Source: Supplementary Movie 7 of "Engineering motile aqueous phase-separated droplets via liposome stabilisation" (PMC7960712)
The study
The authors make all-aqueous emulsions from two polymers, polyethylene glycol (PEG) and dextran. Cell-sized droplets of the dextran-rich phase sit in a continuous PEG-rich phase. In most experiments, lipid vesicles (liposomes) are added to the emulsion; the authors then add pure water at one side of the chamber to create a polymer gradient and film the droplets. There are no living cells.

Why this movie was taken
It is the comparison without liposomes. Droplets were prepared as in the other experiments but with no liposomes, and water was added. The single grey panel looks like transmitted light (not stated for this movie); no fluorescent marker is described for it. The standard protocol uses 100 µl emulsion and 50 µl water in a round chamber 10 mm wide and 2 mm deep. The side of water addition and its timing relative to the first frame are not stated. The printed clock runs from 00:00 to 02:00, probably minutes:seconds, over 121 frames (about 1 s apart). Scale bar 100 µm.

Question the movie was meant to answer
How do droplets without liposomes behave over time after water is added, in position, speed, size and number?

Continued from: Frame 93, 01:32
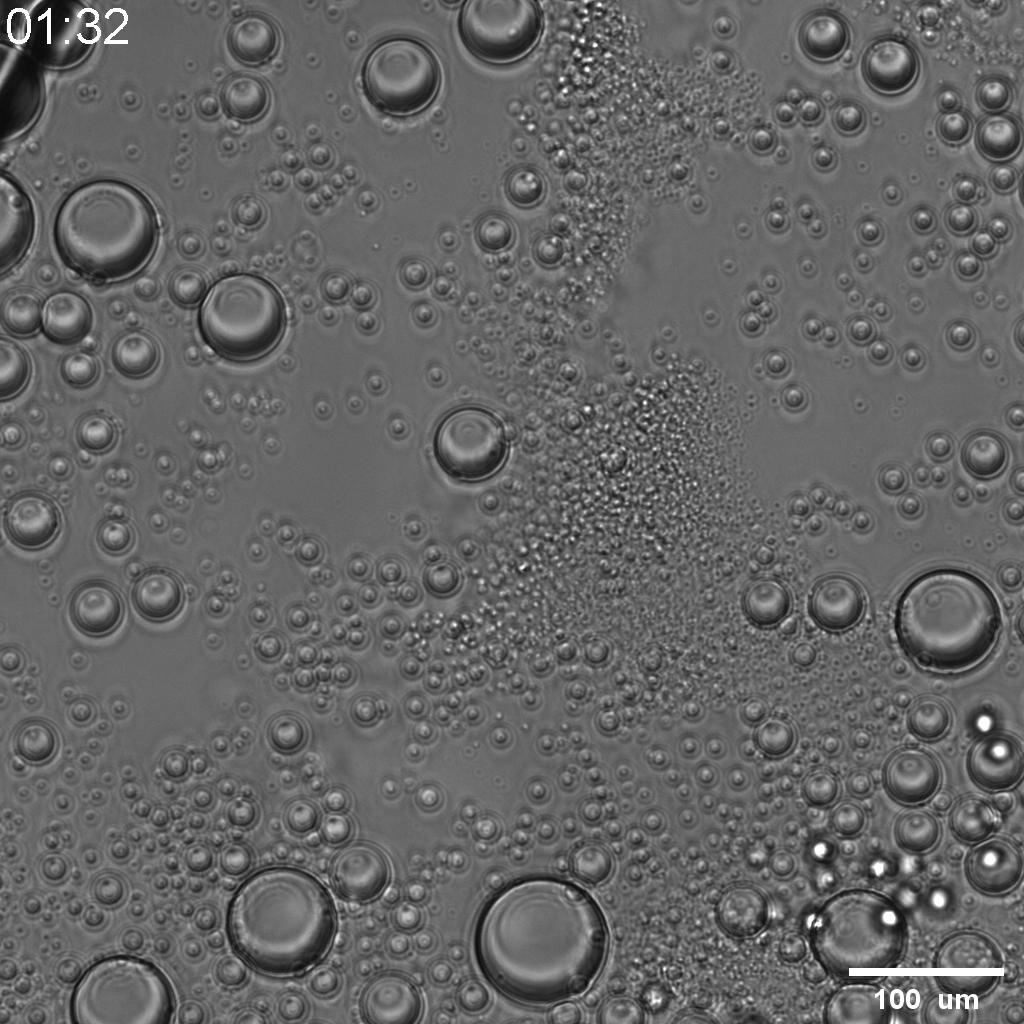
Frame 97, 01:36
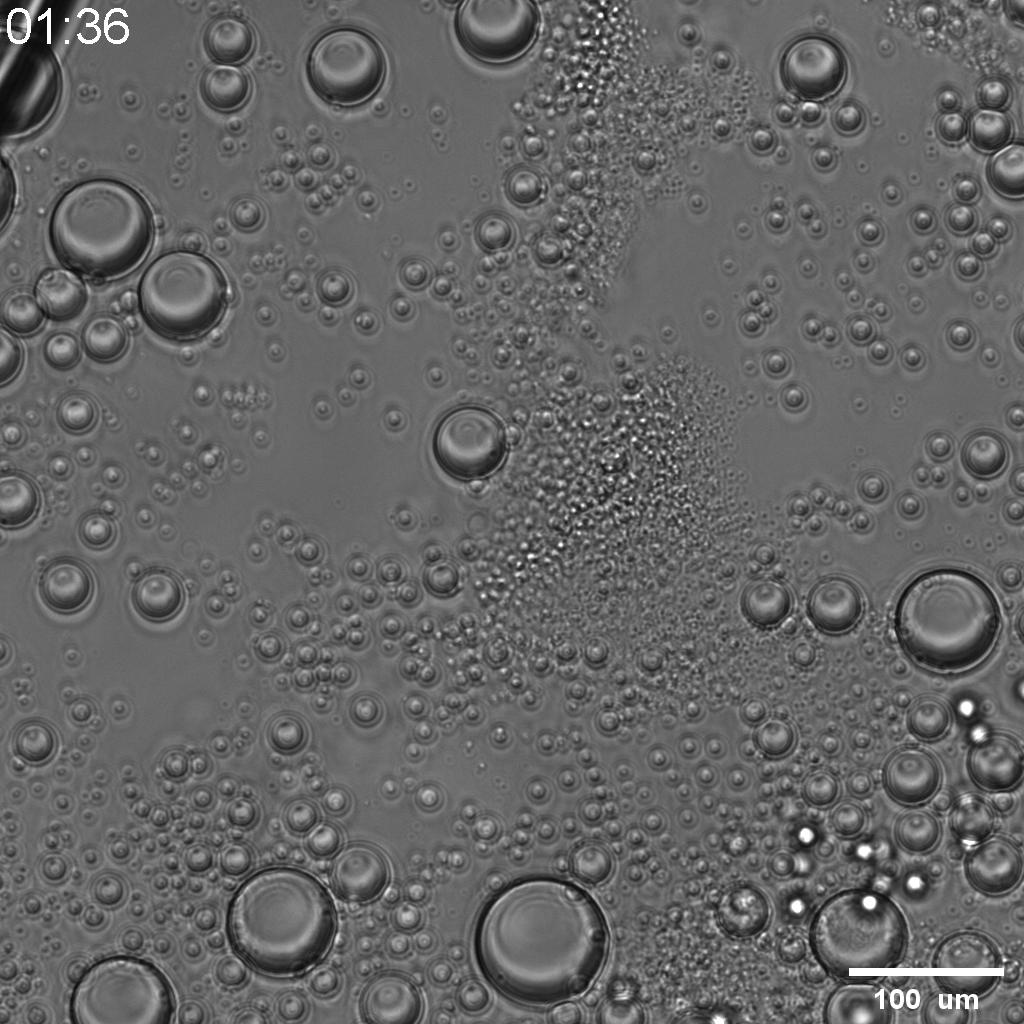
A pushed droplet now fuses, so flow-driven pressing and film rupture together reduce droplet number. The small droplet ahead of the traveller (about 56 µm) is squeezed toward the large resting droplet at upper left and remains distinct at 01:34. By 01:35 it has disappeared, and the traveller's slight growth suggests that it was taken in there. The traveller slows from about 13 to 4 µm/s as it nears the large droplet, shifting it only slightly; viscous resistance in the narrowing PEG-rich gap probably brakes it.

At upper right, droplets of about 33 and 37 µm touch at 01:34 and become one of about 43 µm by 01:35, close to their summed volume. A pair at upper left has just made contact and is unfused.

At the top, a roughly 51 µm droplet moves at about 9 µm/s while one of similar size beside the fine-droplet band stays almost still. Size alone therefore does not set speed; height, floor contact or local flow must matter too. Large resting droplets still show no shrinkage.

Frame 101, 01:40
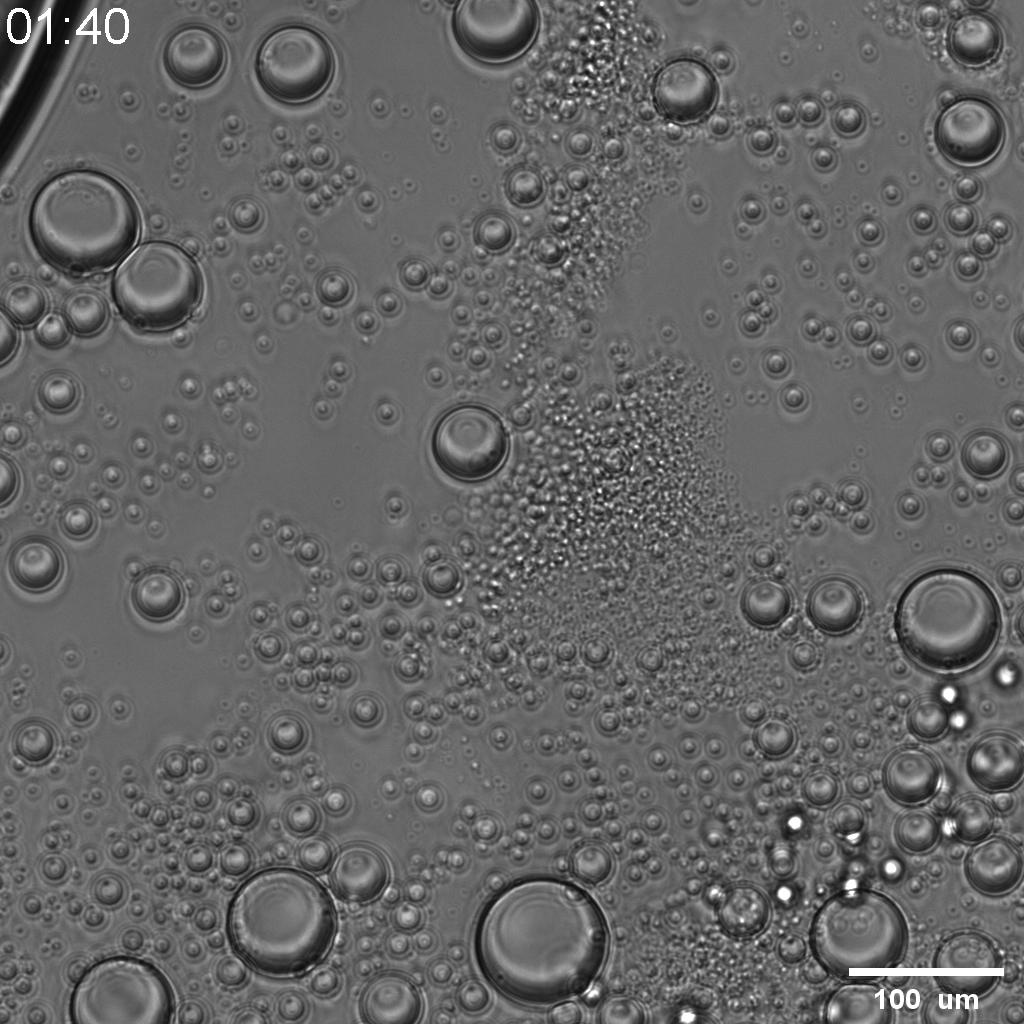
Dextran-rich droplets are fusing in quick succession where flow crowds them. At the upper left, the pair that had just made contact fuses by 01:37, giving a droplet of about 40 µm. The large droplet below takes in its roughly 33 µm neighbour between 01:38 and 01:39, growing from about 67 to 70 µm, as summed volumes predict. The 57 µm traveller now presses against it but stays unfused, so the smaller partner merged first; broader PEG films between large droplets may drain more slowly. At upper right, a cluster fuses stepwise, leaving one droplet of about 43 µm by 01:40.

The recently fused 43 µm upper droplet accelerates leftward from about 17 to 25 µm/s, passing small droplets that hold still, so driving remains strong but local. In the upper-left corner, a droplet apparently joins a much larger body between 01:39 and 01:40, though most of that body lies outside the field. Large resting droplets show no shrinkage.

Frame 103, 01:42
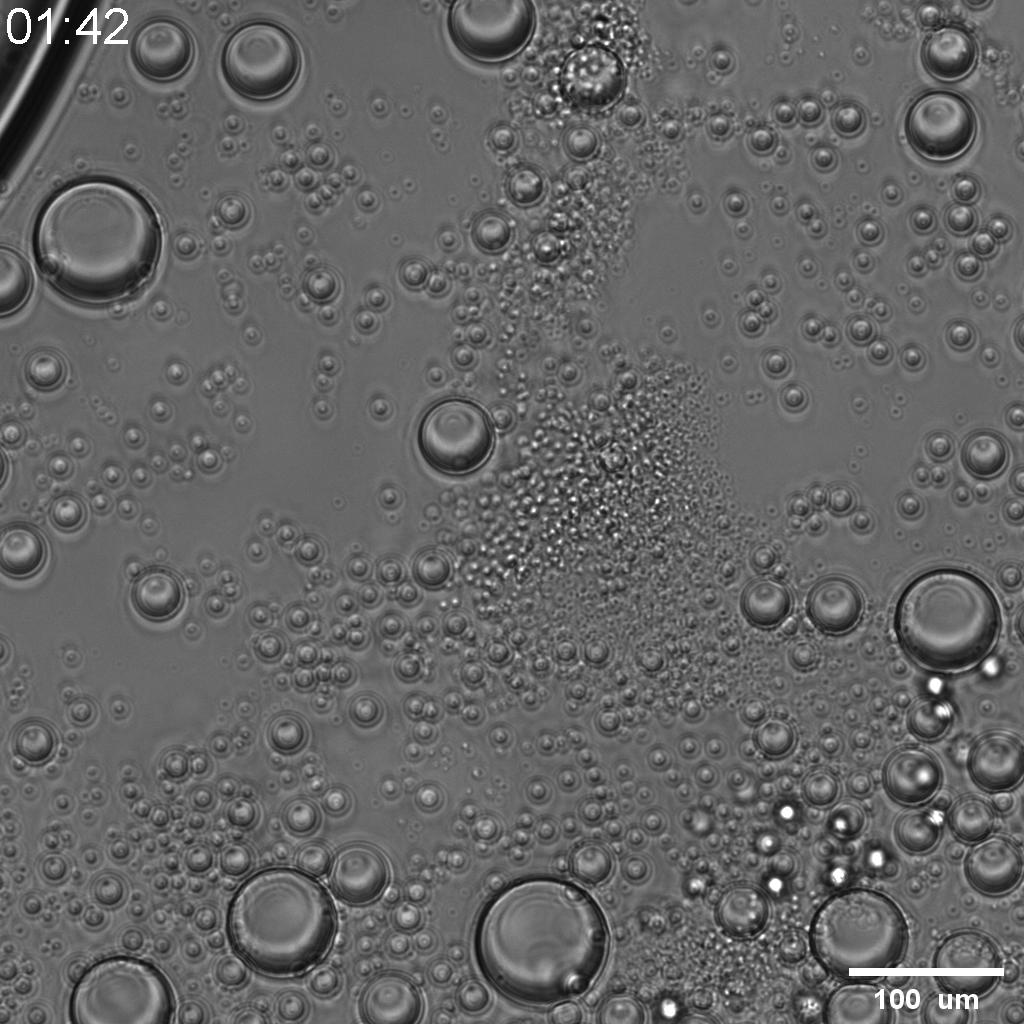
The traveller's delayed contact with the large resting droplet at upper left now ends in fusion. Droplets of about 70 and 58 µm keep separate outlines at 01:40 and form one round droplet of about 81 µm by 01:41, as summed volumes predict. The product sits close to the pair's shared centre of mass, as expected if interfacial tension pulls the two together once the PEG film ruptures. It then shifts at roughly 8 µm/s, mainly leftward, so fusion may again have loosened a resting droplet, or local flow may be carrying it. Beside it, a small cluster collapses into one edge droplet by 01:42.

The 46 µm central droplet, at rest through all the earlier traffic, now sets off too. It stays within about 1 µm until 01:41, then moves toward the upper left at about 9 µm/s by 01:42, with no visible change of size. The fine-droplet band already lies against it. Fusion with a large neighbour therefore did not release it; changing local flow, or an interfacial or polymer-gradient force that has now reached it, fits better.

The 43 µm upper droplet speeds up to about 33 µm/s while crossing the fine-droplet band without growing, again favouring passage at another height.

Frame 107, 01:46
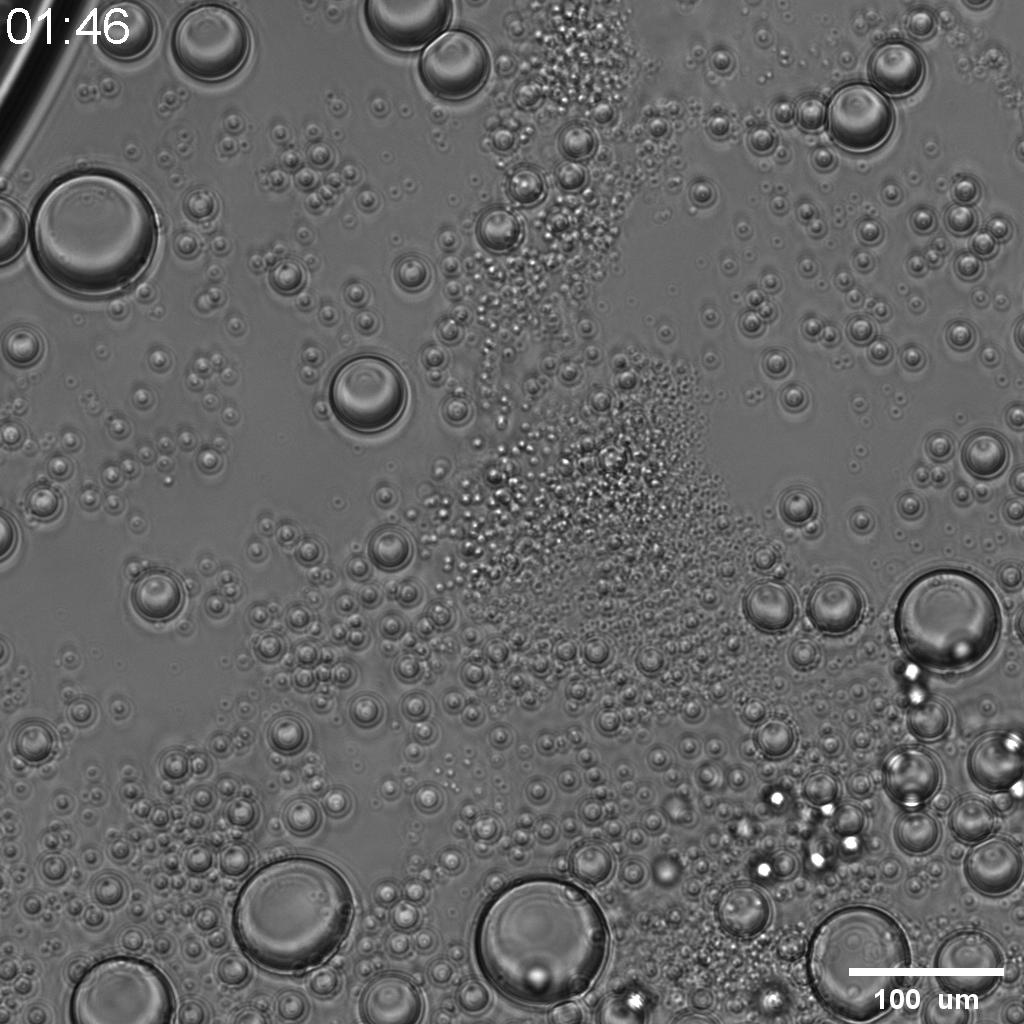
Delayed contacts between bare dextran-rich droplets now resolve, two almost together. At lower left, droplets of about 70 and 39 µm stay distinct until 01:45, then share one outline by 01:46. At lower right, a roughly 63 µm droplet joins its lower neighbour in the same second. Both products are still elongated along the old line of contact, so interfacial tension is rounding them after the PEG film has ruptured. The first averages about 76 µm, near its summed volume. A small cluster above the right-hand droplets also collapses into one of about 24 µm by 01:45.

The central droplet that rested until 01:41 now travels steadily away from the fine-droplet band at about 16 µm/s, little changed in size, so a droplet can go from rest to full speed within about 2 s without a large fusion. Unequal speeds keep creating contacts: the 43 µm upper droplet, slowing from about 28 to 20 µm/s, catches a larger one moving at about 13 µm/s and touches it unfused. At upper right, one droplet overtakes its neighbour, also unfused. The 81 µm fusion product slows to under 2 µm/s, so its shift was brief. Isolated large droplets show no dissolution.

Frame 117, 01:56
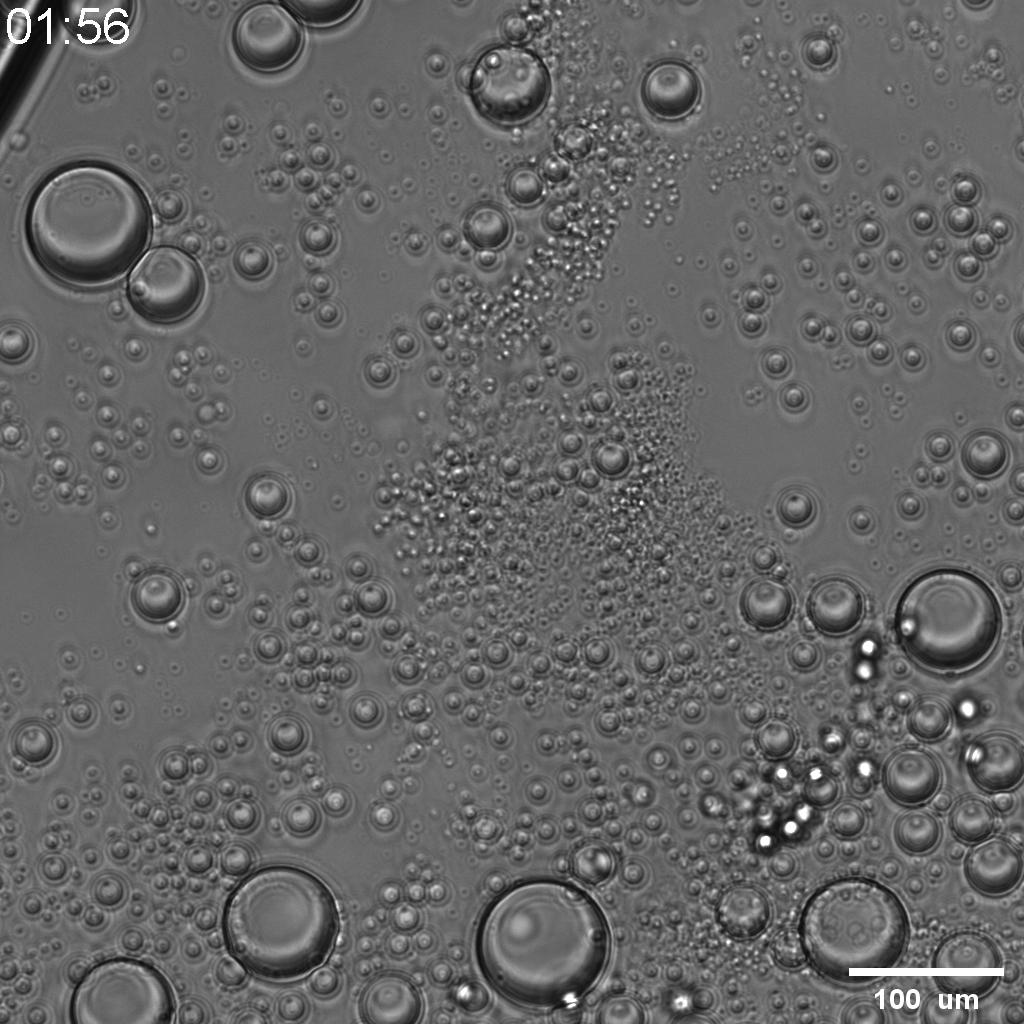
The two mergers caught midway finish, while transport sets up new contacts that stay unfused. Interfacial tension has rounded the lower-left and lower-right products by 01:48, at about 73 and 70 µm, again within about 2 s of film rupture.

The former central resting droplet, now 45 to 50 µm, travels steadily at about 16 µm/s, slows to about 7, and touches the resting 81 µm droplet by 01:56, as expected if a thinning PEG-rich film brakes it. At the top, a 45 µm droplet slides around its larger neighbour without fusing. The upper-right pair separates as the larger accelerates from about 16 to 27 µm/s; it also grows from about 44 to 51 µm. It touches a small droplet in its path at 01:47 and has taken it in by 01:48, so sweeping up small droplets explains at least part of this growth.

A roughly 29 µm droplet moves leftward at only about 9 µm/s, while others rest nearby. Bright bodies still cross unmoved right-hand droplets at 3 to 4 µm/s, supporting flow at another height. Large resting droplets show no dissolution.

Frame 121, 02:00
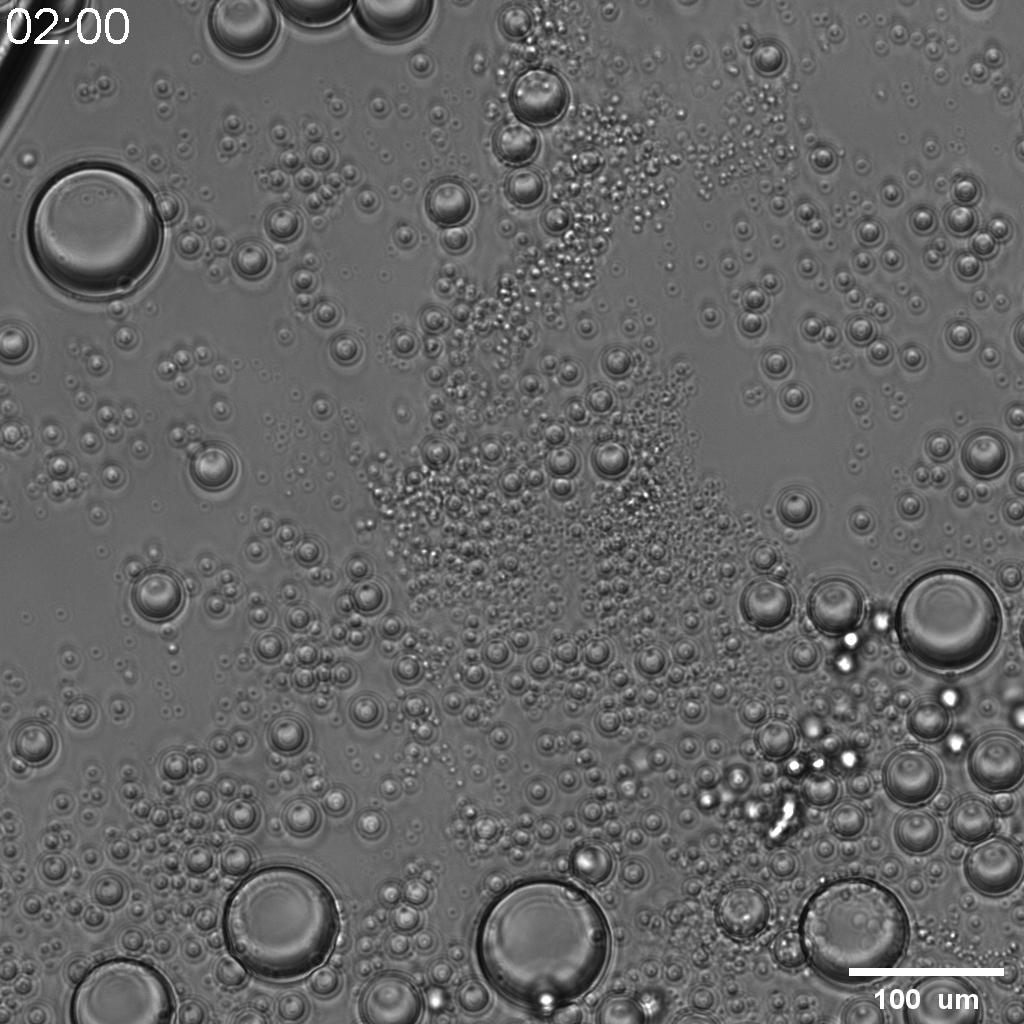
Without liposomes, bare dextran-rich droplets keep fusing to the end. The braked traveller (about 49 µm) and the 80 µm resting droplet become one by 01:57, about 86 µm across, as summed volumes predict. That contact lasted only a second or so, whereas an earlier pair waited at least 80 s, so droplet size alone does not set film drainage. The product then stays almost still.

Transport also persists: the 51 µm droplet runs at about 23 µm/s into the large droplets at the top, while a 38 µm one follows at about 21 µm/s and stops against a slower neighbour. Neither visibly fuses by 02:00.

Over two minutes, collisions and fusion left fewer, larger round droplets, while motion stayed irregular and local and many droplets rested. Isolated resting droplets did not shrink: their outlines widened slowly, for example from about 27 to 30 µm and from 67 to 70 µm, mostly in the first 75 s. Slow water uptake would fit dilution, but spreading on the floor, capture of fine droplets or focus could contribute. Dilution here did not dissolve them, although some fine-droplet loss remains possible. Flow probably carries much of the movement, but these frames cannot exclude interfacial or polymer-gradient forces.

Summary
This cell-free system models membraneless compartments: dextran-rich droplets demixed from a PEG-rich phase, here without liposomes. Both phases are watery and the interfaces bare, so droplets are free to fuse once the PEG-rich film between them drains and ruptures. The emulsion starts polydisperse at 00:00. Coalescence is visible within the first seconds and continues to the end. Some contacts fuse within about a second, but the bottom pair, apparently touching in the first frame, waits until 01:21. After rupture, interfacial tension rounds the product in 1–2 s (00:56–00:57, 01:17–01:19), and its size roughly matches the parents' summed volumes. Isolated resting droplets also widen slowly, by up to a few micrometres, mostly before 01:15.

Motion sets up many encounters. Some droplets travel, mostly leftward, at about 10–25 µm/s and up to about 33 µm/s near 01:42, often stopping, speeding up or sliding past neighbours. Others stay within a few micrometres of their starting place, and one central droplet rests until 01:41 before setting off. Flow that differs with height and place probably explains much of this. By 02:00 fewer, larger droplets remain, beside persistent fine ones.

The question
Partly. Without liposomes, droplets fuse repeatedly, so large ones grow and local numbers fall (compare 00:00, 01:21 and 02:00). Droplets enter and leave the field, however, so total number was not measured. Fusion explains the sudden growth steps. Isolated droplets do not shrink; one at the right stays in place while its outline widens from about 27 to 30 µm, which argues against dissolution but leaves slow swelling possible. Movement is uneven: travellers mostly go left at changing speeds, while neighbours rest (01:36) or fine droplets drift down the field (00:30), so there is no uniform migration. In two of the paper's liposome movies (Supplementary Movies 1 and 6) the liposomes form caps on one side of the droplets, and two large droplets followed there reach only about 3–6 µm/s; those are other chambers and times, so they show a contrast but not its cause. This movie cannot relate motion to the polymer gradient, because the water side and timing are unknown.

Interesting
First, contact time before fusion ranges from about 1 s to at least 80 s, even between large droplets. Film thickness, pressing force or hidden height differences could set it. I am confident of the variation in apparent contact time, not its cause. Labelled dextran and fast confocal stacks would measure true gaps.

Second, similar-sized droplets move or stay still side by side (01:36). Some start moving seconds after fusing, but the 46 µm central droplet reaches 16 µm/s within about 2 s of leaving rest (01:41–01:43) with no visible change in size. Floor adhesion, slow fluid near the floor, or a changing local gradient could control this. I am fairly sure size alone does not set speed. Tracer beads at several heights and a non-stick floor would separate the explanations.

Third, isolated resting droplets widen smoothly, from about 34 to 38 µm in one case (00:00–02:00), without large mergers. Water entering as the PEG-rich phase is diluted, flattening on the floor, or uptake of fine droplets could do this, and a focus shift could add to it. I am confident of the wider outlines, not of the cause. Confocal volumes of labelled dextran would show whether volume rises and concentration falls.

